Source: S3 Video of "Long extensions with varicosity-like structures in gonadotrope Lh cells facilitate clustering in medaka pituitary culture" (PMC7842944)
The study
The authors examine the long cellular extensions of luteinizing hormone-producing (Lh) cells of the fish medaka (Oryzias latipes), in pituitaries and in dissociated primary cultures, and test what the extensions may do.

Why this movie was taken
It belongs to the calcium uncaging experiments. Cultures from adult female tg(lhb:hrGfpII) fish, one to two days after plating, were loaded with the caged calcium compound NP-EGTA-AM and the calcium dye Cal-590-AM (brighter when cytosolic calcium rises). A 405 nm laser pulse (50-250 ms) released calcium in the soma of one Lh cell. The corresponding figure shows two Lh cells joined by an extension; which one was targeted is not labelled in the frames. Single panel, pseudo-coloured; in a related figure blue is basal and red is peak calcium. Widefield, 40X objective. The methods state sampling at 0.5 Hz; the movie's frame interval and playback speed are not stated, and no clock or scale bar is visible in the supplied frames. For analysis, images with laser reflection were removed.

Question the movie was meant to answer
After calcium is released in one soma, where and when does the calcium signal change in that cell, its extension and the other cell?

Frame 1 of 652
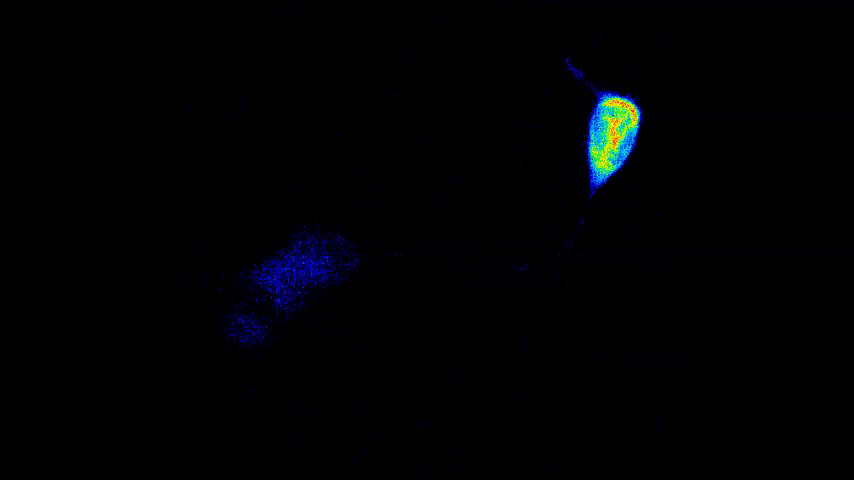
Lh cells are the pituitary gonadotropes that secrete luteinizing hormone. In gonadotropes generally, GnRH raises cytosolic calcium, through release from internal stores and entry through voltage-gated channels, and this drives hormone exocytosis. Pumps and exchangers then clear it. Here, light-triggered release from NP-EGTA bypasses the receptor, testing whether a calcium rise started in one soma stays there, enters its extension or reaches the partner. In other work, fish gonadotropes can be coupled by gap junctions, so such spread is plausible but not yet shown here.

At the start, the two cells differ sharply. One teardrop-shaped soma gives a strong Cal-590 signal and sends a thin process from its broad end; another leaves its tapered end and continues as faint, broken segments curving toward the second cell. The second soma is dim and diffuse, with a smaller dim body beside it, possibly another cell.

The bright soma may hold more calcium, but a single-wavelength dye cannot separate that from greater dye loading, thickness or better focus. Its uneven interior, strongest along the broad-end margin and a central band, probably partly reflects organelles excluding or trapping dye. No uncaging response can be inferred from this frame; it serves as a reference, and the target remains unidentified.

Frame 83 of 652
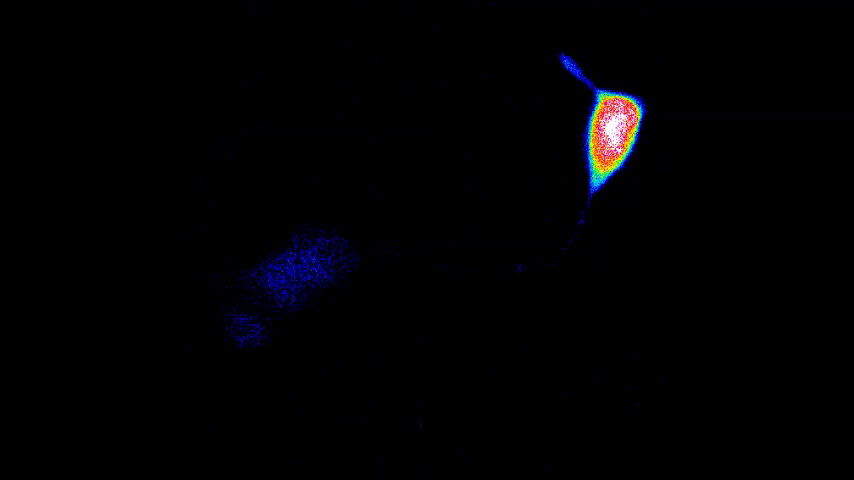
The bright Lh cell now undergoes a large, cell-wide calcium rise. Its Cal-590 signal drifted down by about 8% through frame 81, then roughly doubled by frame 83. This single-step rise fits photorelease from NP-EGTA and makes this cell the probable target, although the pulse is not marked and a spontaneous transient could look similar.

The patchy interior has given way to a smooth signal peaking mid-soma, as expected if calcium-bound dye in the cytosol, and probably the nucleus, now outshines dye held in organelles; the thick cell centre also adds signal in widefield. Store release or channel entry may be amplifying the uncaged calcium.

The short process at the broad end brightens along its visible length, so the rise is not confined to the soma. Diffusion or local channel entry could carry it there. Beyond its root, the long extension stays near its earlier flicker, and the partner soma shows no rise, so transmission between the cells is not yet evident.

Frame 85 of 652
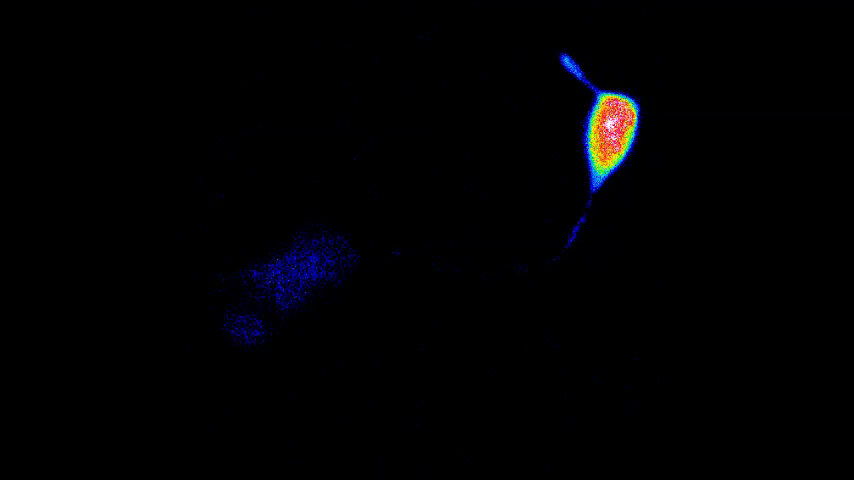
The calcium rise now reaches the near part of the long extension while the soma is already coming down from its peak. The tapered-end process brightens over a continuous stretch in both frames after the peak, and the short broad-end process also gains signal. Scattered light from the soma cannot easily explain this, because the soma is dimming and its most intense central zone has shrunk.

The lag fits calcium, or calcium-bound dye, diffusing out of the soma into a thin process. Voltage-gated entry along the membrane could contribute, but would probably light the extension more uniformly. The soma's early fall probably reflects rebinding by buffers, including unphotolysed NP-EGTA, together with pumping into stores and out of the cell; the processes are too small in volume to drain it much.

Beyond the bend, the extension stays at its flicker level, and the partner soma does not rise, so transfer between the cells is still not shown.

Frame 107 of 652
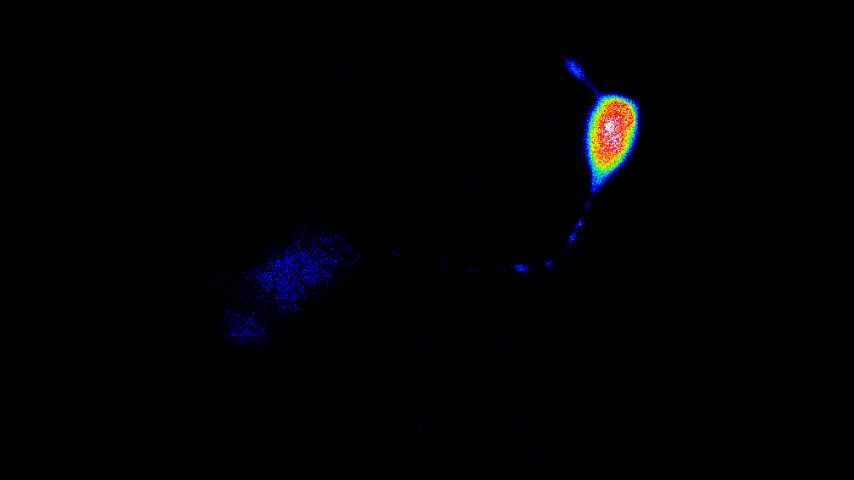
The calcium rise now travels past the bend of the long extension, while the soma's early fall flattens into a high plateau. Two swellings beyond the bend emerge one after the other and strengthen gradually through frame 107, and fainter segments closer to the partner just begin to show. This slow, graded build-up fits buffered diffusion of calcium or calcium-bound dye better than an action potential or fast regenerative wave. The farther swelling outshines the nearer one, however, so it may simply hold more dye-filled cytoplasm, or local store release or channel entry may be adding calcium.

The near stretch has changed from a continuous line into separate beads, and the short process now ends in a compact bulb on a thinner neck. High calcium can loosen the cytoskeleton and make thin processes bead, but focus shifts could contribute.

The soma's plateau suggests that clearance is slow or that continuing entry or release offsets it. The partner soma varies only within its flicker, so transfer to it is still not shown.

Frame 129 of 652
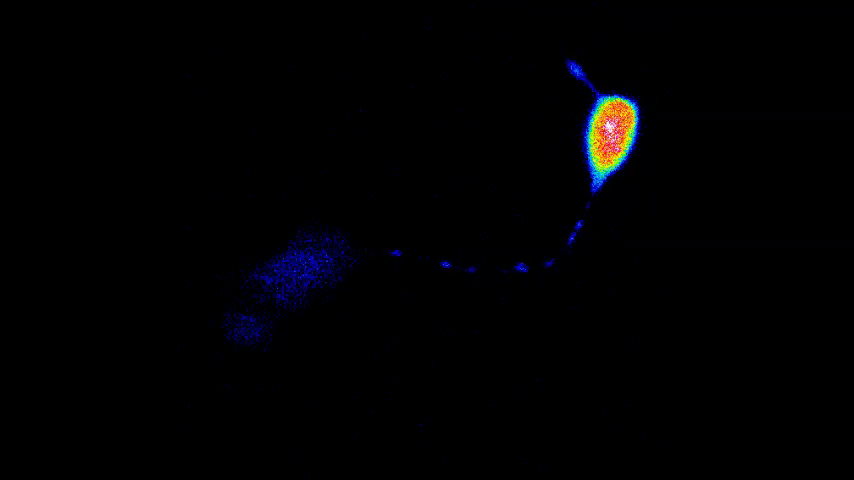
The calcium signal now spreads along almost the whole visible extension and approaches the partner Lh cell. The two middle swellings beyond the bend strengthen by frame 118 and again at frame 129. The swelling nearest the partner shows a small gain at about frame 115 and rises clearly from frames 123 to 129, while those closer to the source hold roughly steady. The whole journey lags the soma's peak by tens of frames, which supports slow buffered spread from the soma.

Simple diffusion along an even tube fits the path as far as the middle swellings, where arrival slows with distance, but not the last stretch: the swelling nearest the partner reaches half its rise at almost the same time as the middle ones, earlier than a slowing front would. Local store release or channel entry there could explain this, as could a small focus change or differences in swelling volume. Some far swellings also match or outshine nearer ones.

The source soma declines only slightly, so it can keep feeding calcium or calcium-bound dye into the process. The partner soma stays within its flicker; the signal has neared its edge without visibly crossing. Whether the last swelling belongs to the source cell or the partner is unresolved.

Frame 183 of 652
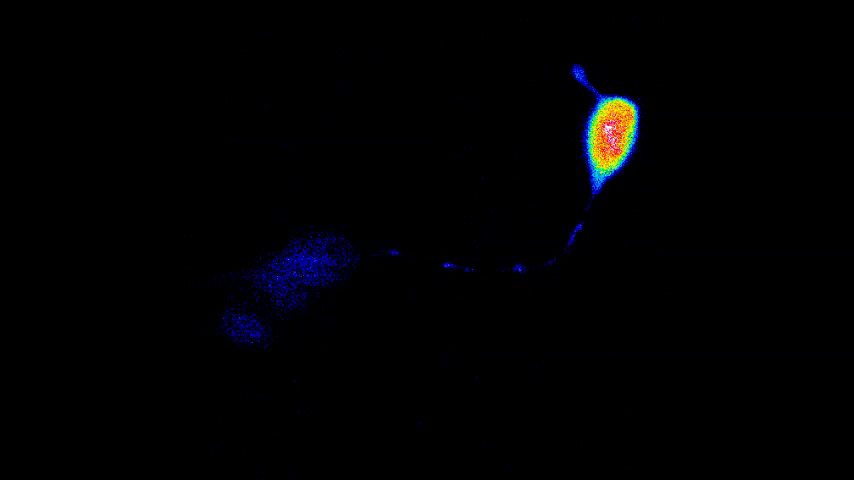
The partner Lh cell now shows a small response at its end facing the extension. Shortly after the nearest swelling lights up, this end of the partner soma begins to gain Cal-590 signal, from about frame 131, and over frames 139 to 183 it averages about 20% above its pre-pulse level. The gain fades with distance into the soma, while the opposite side and the small neighbour stay below their starting levels, so a focus shift of the whole cell is unlikely. The thread between swelling and partner also strengthens from about frame 127. This order fits calcium crossing a contact, or local entry triggered there. An extension ending spread over the partner could look the same, so crossing of the membrane is not proven, and the whole partner does not fire.

The source soma declines only slightly, so supply from stores, membrane or buffers nearly matches removal. The middle and farthest swellings keep gaining until about frames 140 to 150; then the farthest weakens, and the one just past the bend fades to a faint thread. Local clearance may now exceed supply there. The two near beads join into a streak, so beading is partly changeable.

The short process retracts: its bulb rounds up and the process is now about a quarter shorter than just after the rise.

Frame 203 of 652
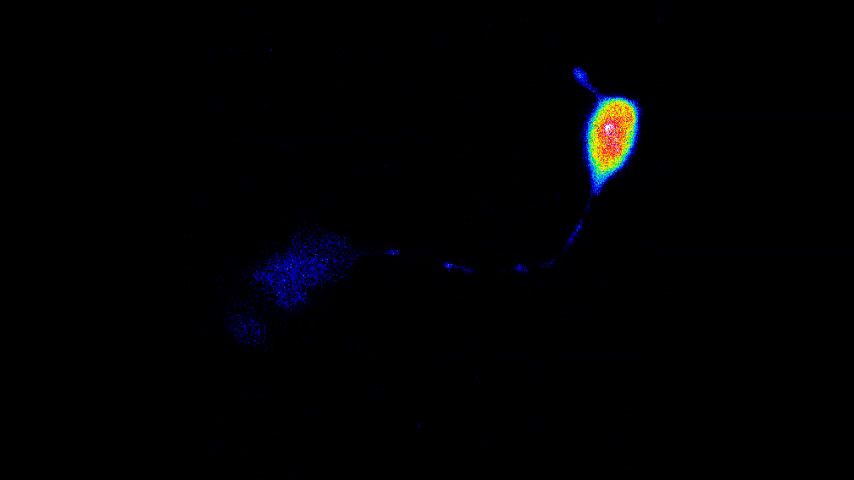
The partner Lh cell keeps a modest gain at its end facing the extension: across this interval Cal-590 signal there averages about 15% above its pre-pulse level, easing toward frame 203, while the rest of its soma stays below its starting level. A gain held over many frames beside the contact supports local calcium entry or transfer, though an overlying extension ending remains possible. At frame 203 the side away from the extension looks stronger, but only in that frame, so this is flicker. The small neighbouring body is dimmer than at frame 183, which was itself a momentary high.

The source Lh cell stays at its calcium plateau with almost no further fall in Cal-590 signal, so supply and removal remain nearly balanced, or buffers are releasing calcium about as fast as pumps clear it. In its long extension the middle swellings hold, while those just past the bend and nearest the partner weaken slightly, so outward spread has not resumed. The short process draws a little closer to the soma, continuing its retraction.

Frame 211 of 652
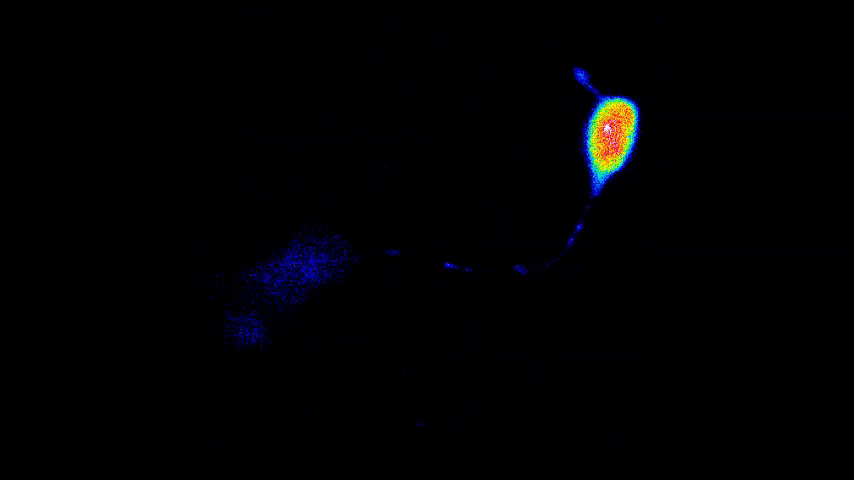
The source Lh cell stays at its calcium plateau, and the extension sends no further signal, so the system remains in its slow balance of calcium supply and removal. The soma's Cal-590 signal and high-calcium core are essentially unchanged, and the far swellings of the extension hold their places with only small fluctuations. The streak in the near stretch separates into two beads again, which supports reversible beading, probably from cytoplasm shifting within the thin process, although slight focus changes could also do this.

The partner's gain at its contact end is now only slight, close to its pre-pulse level, although that end still compares well with the rest of the soma, which stays lower. The local response is therefore fading while the source remains high, as expected if transfer or local entry has weakened and the partner's pumps are clearing it. The stronger far side at frame 203 is already gone in the next frames, which makes flicker the best reading there. The small neighbouring body regains signal by frame 211, so its earlier dimming was not a lasting fall in calcium.

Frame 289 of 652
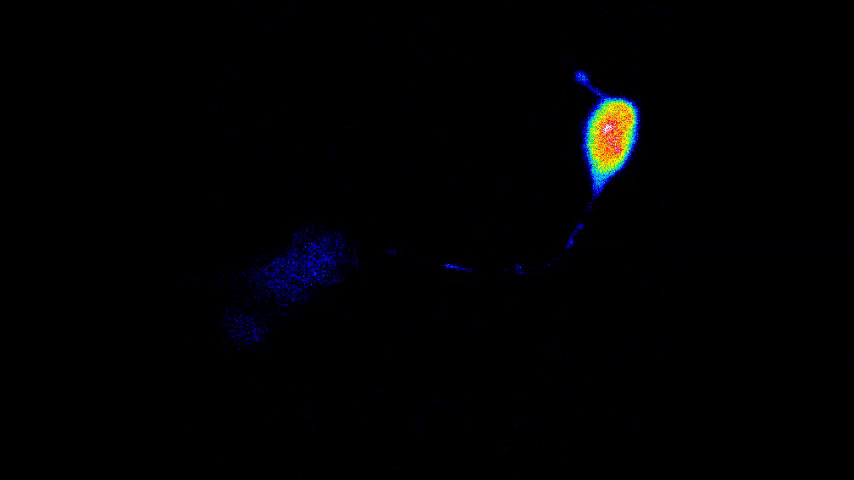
The source Lh cell still holds its calcium plateau, with only a slight fall in the soma: by frame 289 the zone of strongest Cal-590 signal is a little thinner. The partner's far half and the small neighbour dim by at least as much, so bleaching or dye loss can account for it.

The extension is losing signal faster than the soma. The swelling nearest the partner falls steadily to less than half its level at frame 211, and the one on the soma side of the middle pair also fades. Thin processes have much membrane for their volume, so local extrusion could outpace supply from the soma. The middle pair instead keeps most of its signal and draws together into a streak, so moving cytoplasm or a focus change could also contribute. The short process shortens slightly and its bulb becomes rounder on a distinct neck, continuing its slow retraction.

The partner's contact end eases back to about its pre-pulse level as the last swelling fades. This parallel decline fits a partner response that depends on the signal arriving along the extension.

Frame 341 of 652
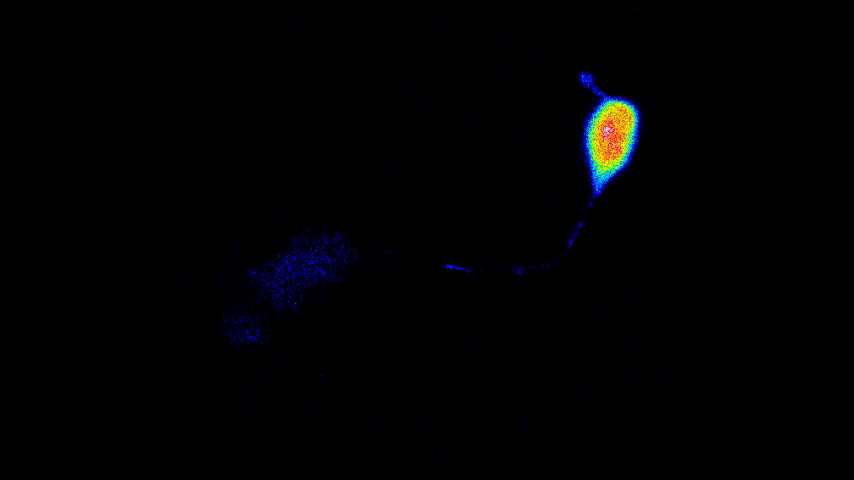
The source Lh cell still holds its calcium plateau, with almost the same zone of strong Cal-590 signal in the soma, so supply and removal remain close to balance. The clearest change is mechanical: the bulb on the short process draws gradually toward the soma, and the process is now a little over 40% shorter than just after the calcium rise. This strengthens the case for retraction. The tip held its place before the pulse and began to withdraw soon after it, so sustained calcium may be promoting it by activating actomyosin or loosening adhesion; a direct effect of the laser is also possible, and the movie does not separate them.

The swelling nearest the partner reappears in frames 298, 306 and 332 and is faint again at 341, but these are fluctuations around a low level and it does not recover its earlier signal. The elongated middle swelling persists, formed from the two middle swellings as they merge.

A faint thread reaches toward the partner's edge around frames 315 to 324, consistent with contact. The partner's contact end falls slightly below its pre-pulse level and no new rise begins there, so the earlier local response is largely over.

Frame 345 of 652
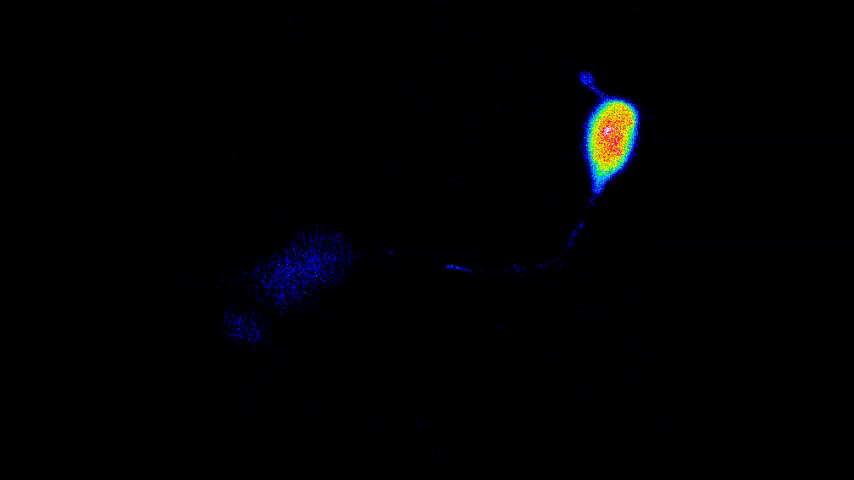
The source Lh cell stays at its calcium plateau, with essentially the same Cal-590 signal and high-calcium core in the soma, so supply and removal remain close to balance over these few frames. The short process keeps its length and its bulb stays put, so any retraction is too slow to register here.

The extension shows no new outward spread. Its elongated middle swelling holds, while the stretch around the bend reads as a more continuous thread and the swelling just past it looks more diffuse, which flicker or slight cytoplasm movement can explain.

The partner soma looks stronger from frame 343 to 345 than at 341, but 341 was a dim moment for much of the soma. The end facing the extension does rise over these three frames, yet three frames are too few to separate a second small calcium entry from flicker, and nothing arrives along the extension to cause one. Its small neighbour also fluctuates. Only a lasting increase would support a new response.

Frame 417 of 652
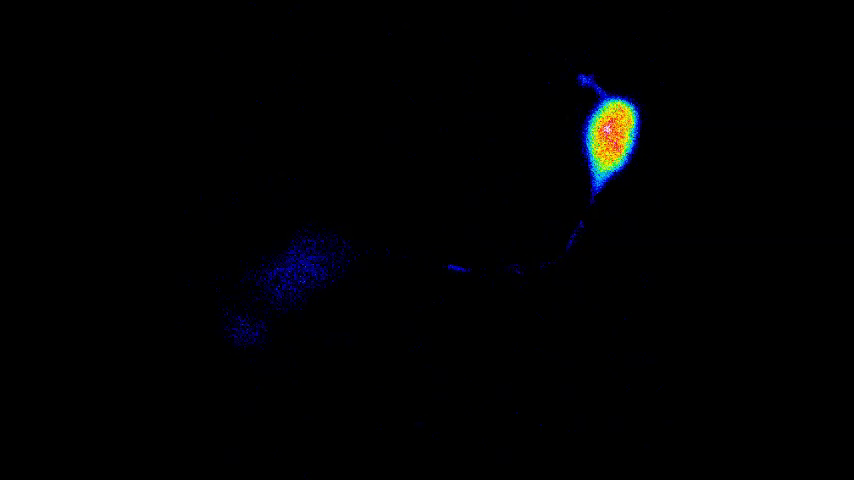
The source Lh cell still holds its calcium plateau: Cal-590 signal in the soma is nearly unchanged, with at most a slight thinning of the strongest zone, so removal outpaces supply only marginally, if at all.

The short process is now being remodelled more than retracted. It shortens only slightly, but its round bulb becomes irregular, with small corners, and its neck looks thicker by frame 417. Cytoplasm moving between bulb and neck, or actin rearrangement at the tip, could do this. The earlier retraction has slowed almost to a stop.

In the long extension, the middle swelling persists, while the one nearest the partner is clear at frame 357 and then stays faint in the sampled frames. This continues its long decline and fits local calcium clearance, or loss of cytoplasm from that swelling.

The partner's small gain at frame 345 does not last, and its contact end stays slightly below its pre-pulse level; its small neighbour dims and recovers. The gain at 345 was therefore probably flicker, and no second response follows the earlier one at the contact end.

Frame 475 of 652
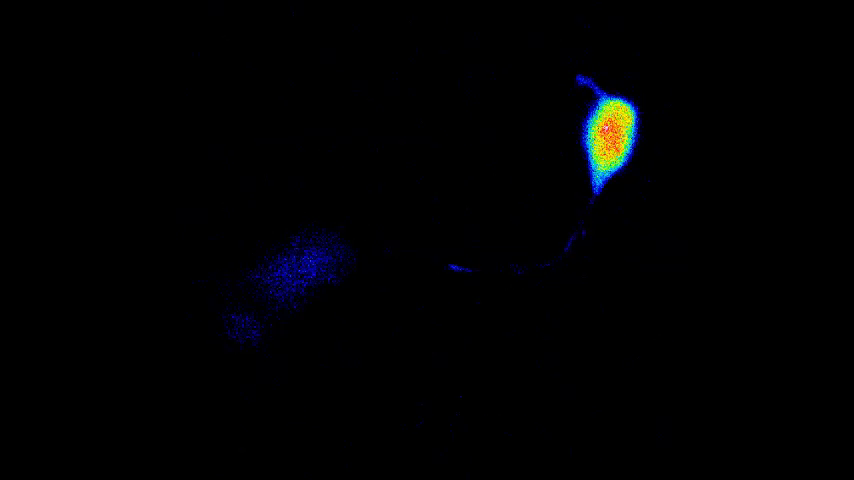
The source Lh cell keeps its calcium plateau, with a very slow decline: the strongest Cal-590 zone in the soma is slightly sparser by frame 475, so removal may now narrowly exceed supply, although bleaching or dye loss could look the same.

The short process continues to remodel. Its bulb narrows and merges with the neck into a more even process with a small angular tip, which fits cytoplasm redistributing along it or actin-driven reshaping. Its length hardly changes, so the earlier retraction, which took away almost half of it, has halted rather than reversed.

The long extension gains no calcium signal. Its elongated middle swelling persists, while the near stretch weakens and the stretch nearest the partner stays barely detectable, so no new outward wave follows.

The partner soma looks slightly stronger at frames 465 and 475, mostly in its middle. The gain is close to its usual flicker and does not begin at the extension side, so it does not resemble the earlier response there. The small neighbour dims at 465 and recovers.

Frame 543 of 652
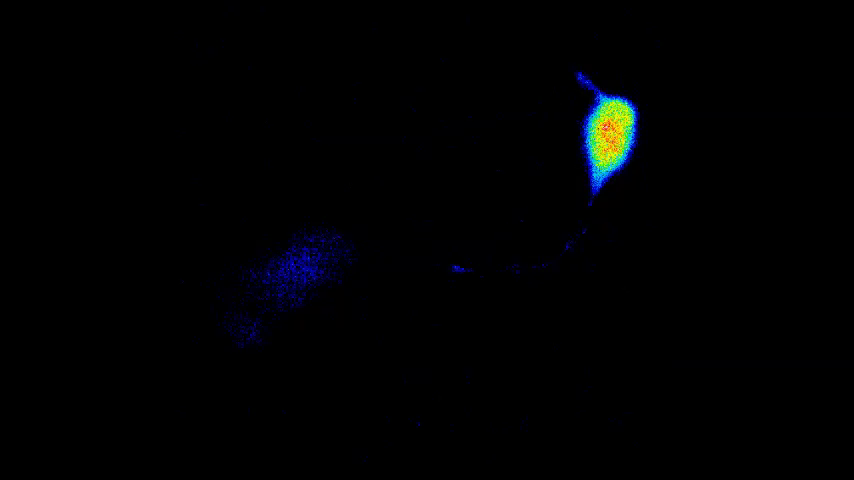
The source Lh cell continues its very slow decline from the plateau, with the strongest Cal-590 zone in the soma a little sparser by frame 543. Removal probably slightly exceeds supply. However, the partner, its small neighbour and the extension also look slightly dimmer in that frame, so bleaching, dye loss or a focus change could contribute.

The long extension shows no new outward spread. Its middle swelling shortens gradually from about frame 509, and the near stretch flickers before ending as faint beads. Local clearance or cytoplasm redistribution could explain this. The short process keeps a small bulb through frame 532, then appears slimmer and straighter at 543, its tip slightly farther out. Retraction has therefore stopped and may be reversing a little, though the process remains far shorter than just after the calcium rise.

The partner's small gain at frame 475 does not grow or lead from the contact side, and it is gone by 543. That favours fluctuation over a second, delayed entry of calcium.

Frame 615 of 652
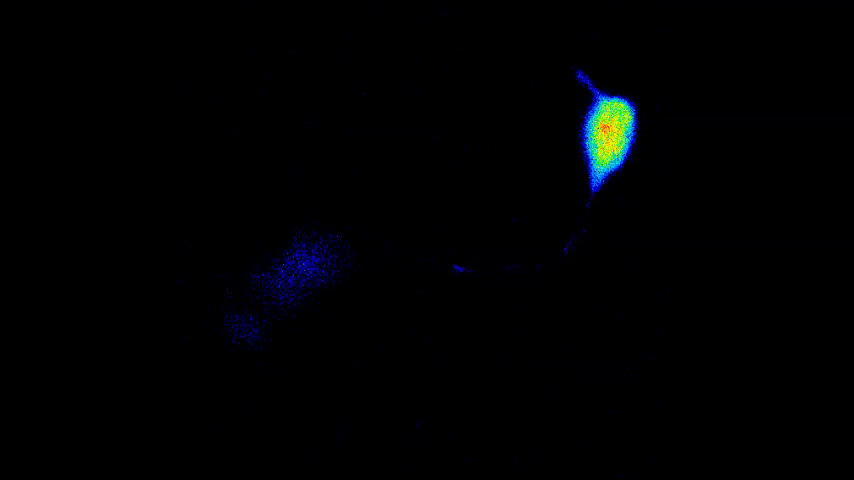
The source Lh cell is now coming down from its calcium plateau more clearly, though still slowly: its strongest Cal-590 zone shrinks stepwise after frame 555 to a small core by frame 615, and the whole soma loses about a tenth of its signal over this interval. The partner and its small neighbour hardly change meanwhile, so bleaching alone is unlikely to explain it. Removal by pumps and exchangers probably now exceeds residual entry or store release. The gradual, one-way course also argues against a brief focus change.

The long extension sends no further signal outward. Its middle swelling becomes slimmer and the stretch around the bend fades in and out, as expected if the soma supplies less calcium, although small cytoplasm shifts would look similar. The short process stays slim and keeps its length, so no retraction resumes.

The partner's signal wanders within its soma without a lasting gain or any lead from the contact side, and its small neighbour dims and recovers. No second response follows the earlier one at its contact end, despite the prolonged elevation in the source.

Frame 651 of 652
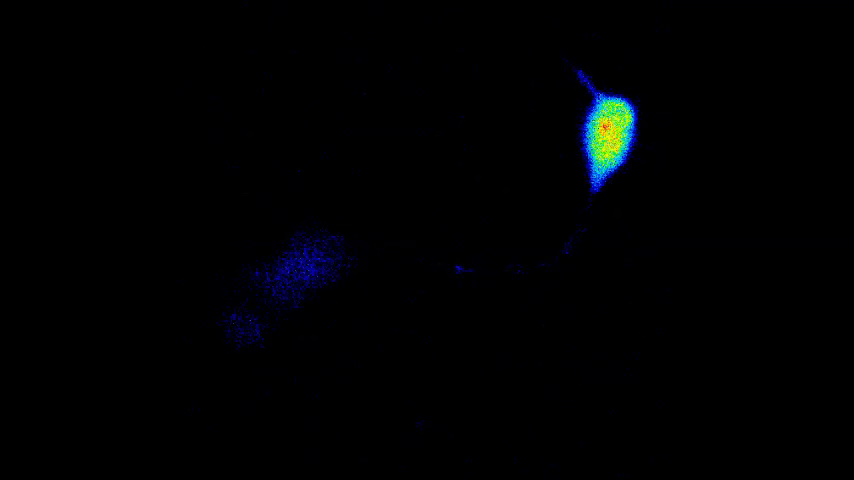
The source Lh cell ends the movie with its overall Cal-590 signal almost back to its pre-pulse level, the strongest zone staying a small mid-soma core through frame 651. Calcium itself has probably not fully recovered: the dim cells lost roughly a third of their signal over the movie, so bleaching or dye loss may hide a remaining elevation, and the smooth interior has not regained its patchy pattern.

The long extension keeps its compact middle swelling and faint, flickering beads, with no second outward wave. The short process does not retract; a faint thread beyond its tip at frames 627, 645 and 651 may be a fine distal continuation or a fibre left along the path of the earlier retraction.

The partner and its neighbour fluctuate without a lasting rise here. Overall, the movie supports slow calcium spread from the source soma through most of the extension, followed by a small, temporary rise at the partner's contact end that does not become a cell-wide response. It does not show whether calcium crossed between the cells or the extension's own ending brightened over the partner; a membrane marker, or a repeat with gap junctions blocked, would separate these.

